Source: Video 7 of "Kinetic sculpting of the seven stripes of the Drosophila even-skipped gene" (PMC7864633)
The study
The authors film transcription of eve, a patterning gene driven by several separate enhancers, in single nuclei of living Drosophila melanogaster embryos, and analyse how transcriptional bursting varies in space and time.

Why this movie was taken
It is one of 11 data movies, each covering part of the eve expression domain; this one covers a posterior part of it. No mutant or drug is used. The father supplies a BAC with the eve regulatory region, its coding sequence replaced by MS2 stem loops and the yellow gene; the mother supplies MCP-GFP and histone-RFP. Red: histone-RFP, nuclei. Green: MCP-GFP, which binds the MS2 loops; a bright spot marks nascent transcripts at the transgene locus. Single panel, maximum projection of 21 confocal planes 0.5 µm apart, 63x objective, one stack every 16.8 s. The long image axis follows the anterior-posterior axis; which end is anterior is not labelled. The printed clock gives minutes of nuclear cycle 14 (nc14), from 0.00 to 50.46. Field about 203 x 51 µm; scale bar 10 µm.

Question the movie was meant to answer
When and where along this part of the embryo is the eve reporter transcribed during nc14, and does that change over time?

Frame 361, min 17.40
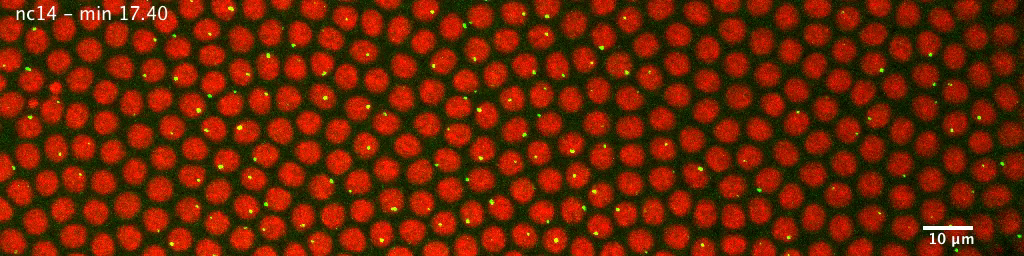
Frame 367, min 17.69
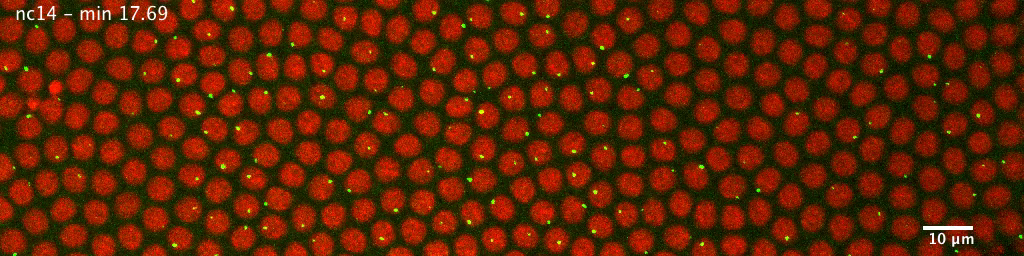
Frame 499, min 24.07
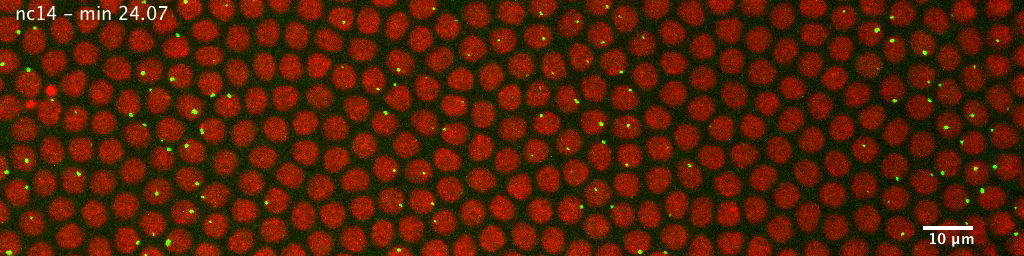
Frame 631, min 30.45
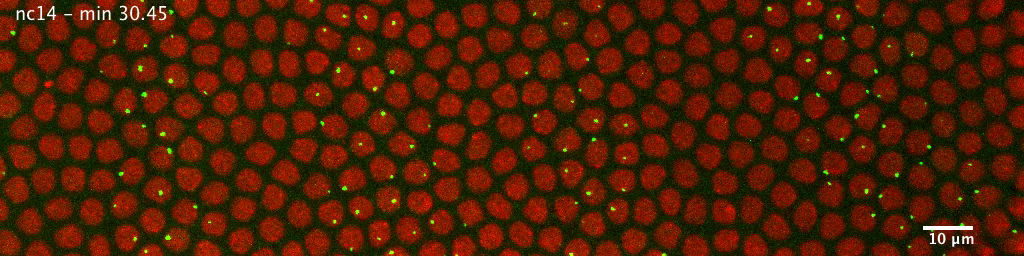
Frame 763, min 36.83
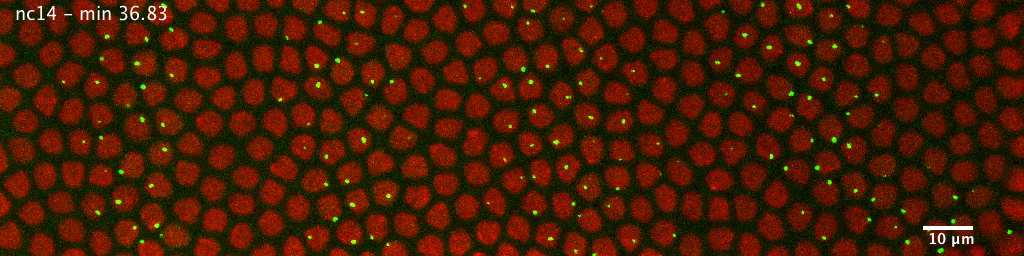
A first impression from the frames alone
The same loci fire early, stay silent for about 11 to 24 min, then fire again when stripe 4 reaches them. Seen: three nuclei followed through the close-ups appear to have two separate transcription episodes. One has a spot at about 15.7-17.7 and 21.5-22.9 min, none from 24 to 34.5, then a spot from about 36 to the end. A second is active until about 27.3, silent to about 43, then fires briefly at 44.7-46.1. A third has a spot at about 22.9-24.4, none for roughly 24 min, then switches on at 48.7 and strengthens to 50.5. In each, the spot returns at roughly the same place in the nucleus. Known: separate eve enhancers drive different stripes and gap domains shift anteriorly. Inference: one promoter may be used first by broad or stripe 3-type input, silenced as interstripe, then reused by the stripe 4 input. That would make interstripe silencing reversible even after many minutes and not a one-way exit. Note 16 described only a brief lull; this long gap is not in the notes.

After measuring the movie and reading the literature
Silenced eve loci often fire a second time
In four living fly embryos, 182 of 1,049 tracked nuclei (stricter count) switched an eve reporter on early, kept it essentially silent for at least 8 minutes and then switched it on again, usually at the front edge of a forming stripe.

What cannot be decided comes first: no data here show which enhancer drives either episode or which repressor causes the silence. The reader's mechanism, stripe 3-type input followed by stripe 4 input, is untested.

The event itself is real. I tracked nuclei through 175 time points; they step about 1 pixel and lie about 28 apart. Two of the reader's three nuclei are secure, silent from 24.1 to 36.0 min and from 24.9 to 48.1 min. The third is ambiguous because its early spot lies at the nuclear edge. In this movie 60 of 289 nuclei pass a strict test for two episodes at least 8 min apart (93 loosely). Over four embryos the strict count is 182 of 1,049.

The silence is close to complete. Signal at the expected locus matches background and the mean residual is about 1% of the on signal, but 25 of 60 gaps contain an isolated detection. Gap nuclei are as bright in red as nearby transcribing nuclei in all 60 cases, so they are in focus; raw z data would be needed to follow the locus itself. The spot returns about 4 pixels from its earlier place, against 11 when shuffled.

Restarts mostly mark the arrival of a stripe. In 125 of 159 late restarts more active neighbours lie on the posterior side, in 31 the reverse; final switch-offs show the mirror image and random active nuclei no bias. The minority may be ordinary long pauses. The stripe 4 region is not special: 51 of 60 cases lie around stripes 5-7.

I found no memory of the first episode: onset differs by 0.51 min (CI -1.16 to 1.6). A 2-min effect would probably have been seen, a 1-min effect might not.

The paper shows both phases as population maps (Figs 3, 6, 7) and describes recruitment of quiescent nuclei at anterior flanks. Figure 7C plots this dataset. Its animation shows both episodes in 38 of 60 of my nuclei, with a method that finds only 90 of 157 ordinary episodes. The passages read do not describe refiring. Reversible eve repression is already known from optogenetic Knirps export. What is left as new is the count, length and position of refiring in unperturbed embryos: a modest extension.

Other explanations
1. Identity swaps or wrong spot assignment: about 3% for the strict set. For: 33 of 93 episodes not secure. Against: small steps, same-place return, crops.
2. Weak transcription through the gap: about 5% as persistent signal. For: isolated detections in 25 of 60 gaps; 0.4% of gap points above threshold against 0% of background. Against: median at background, mean residual about 1% of on. Activity below projection sensitivity, or rare brief bursts, is not excluded.
3. Nucleus out of focus: about 2%. Against: 0 of 60 gap nuclei dim in red, gaps beside visible ON nuclei. The locus alone leaving the stack was not testable without raw z data.
4. Ordinary long pauses in one active state: about 8%, and a likely cause of some cases. For: 31 of 159 restarts lie on the wrong side for edge arrival; 26% of D1 refirers restart by 25 min; paper Fig 3A shows pauses of a few minutes in two traces. Against: 125 of 159 at the leading side, while random active nuclei are balanced.
5. Stripe 3-type enhancer first, stripe 4 enhancer second, in the named nuclei: cannot tell, about 40%. As a general rule it is contradicted: 51 of 60 cases lie in stripe 5-7 territory.

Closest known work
Nearest: PMC11513125 (passages read). Optogenetic export of Knirps reactivates repressed eve 4+6 loci in a mean of 2.5 min, 97% of them; reversible and memoryless over about 10 min. Same: a silenced eve locus fires again. Left as new: it happens without perturbation, in a full-locus reporter, around stripes 4-7, after 8-32 min, with a count. Their silence in unperturbed traces looked irreversible because Knirps kept rising.
PMC7864633 (source, passages read): both phases at population level and stripe treadmilling; no per-nucleus refiring count.
PMC10373528 (passages read): ftz hand-off from zebra to autoregulatory enhancer in the same nuclei; no long silent gap in those passages.
PMC10948998 (passages read): eve stripe shifts with Kr dosage; no refiring in those passages.
PMC3782659 (abstract in search only, not opened): sequential enhancers at brinker.

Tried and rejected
- Wholly empty gaps in every case: rejected, 25 of 60 contain isolated detections.
- Every restart at a leading edge: rejected, 31 of 159 had more active neighbours on the anterior side and 3 were ties (D6 46/8/0, D7 42/14/0, D1 10/4/1, D2 27/5/2).
- My earlier claim that three quarters of late starters had fired before (219 of 297) used loose assignment; the secure figure is 135 of 222.
- Memory: onset p = 0.85, 0.17, 0.47, 0.62 per movie, amplitude p = 0.78, 0.48, 0.45, 0.87; pooled 0.51 min, effects under about 2 min not excluded.
- First background control (never-ON nuclei) was contaminated, a second gave empty percentiles; replaced in a check.
- First animation check found 25 of 60; with position offset refined to correlation 0.80 it found 38 of 60, 22 not showing both.
- A special role for the 3/4 interstripe: rejected.
- One four-movie run gave no output.

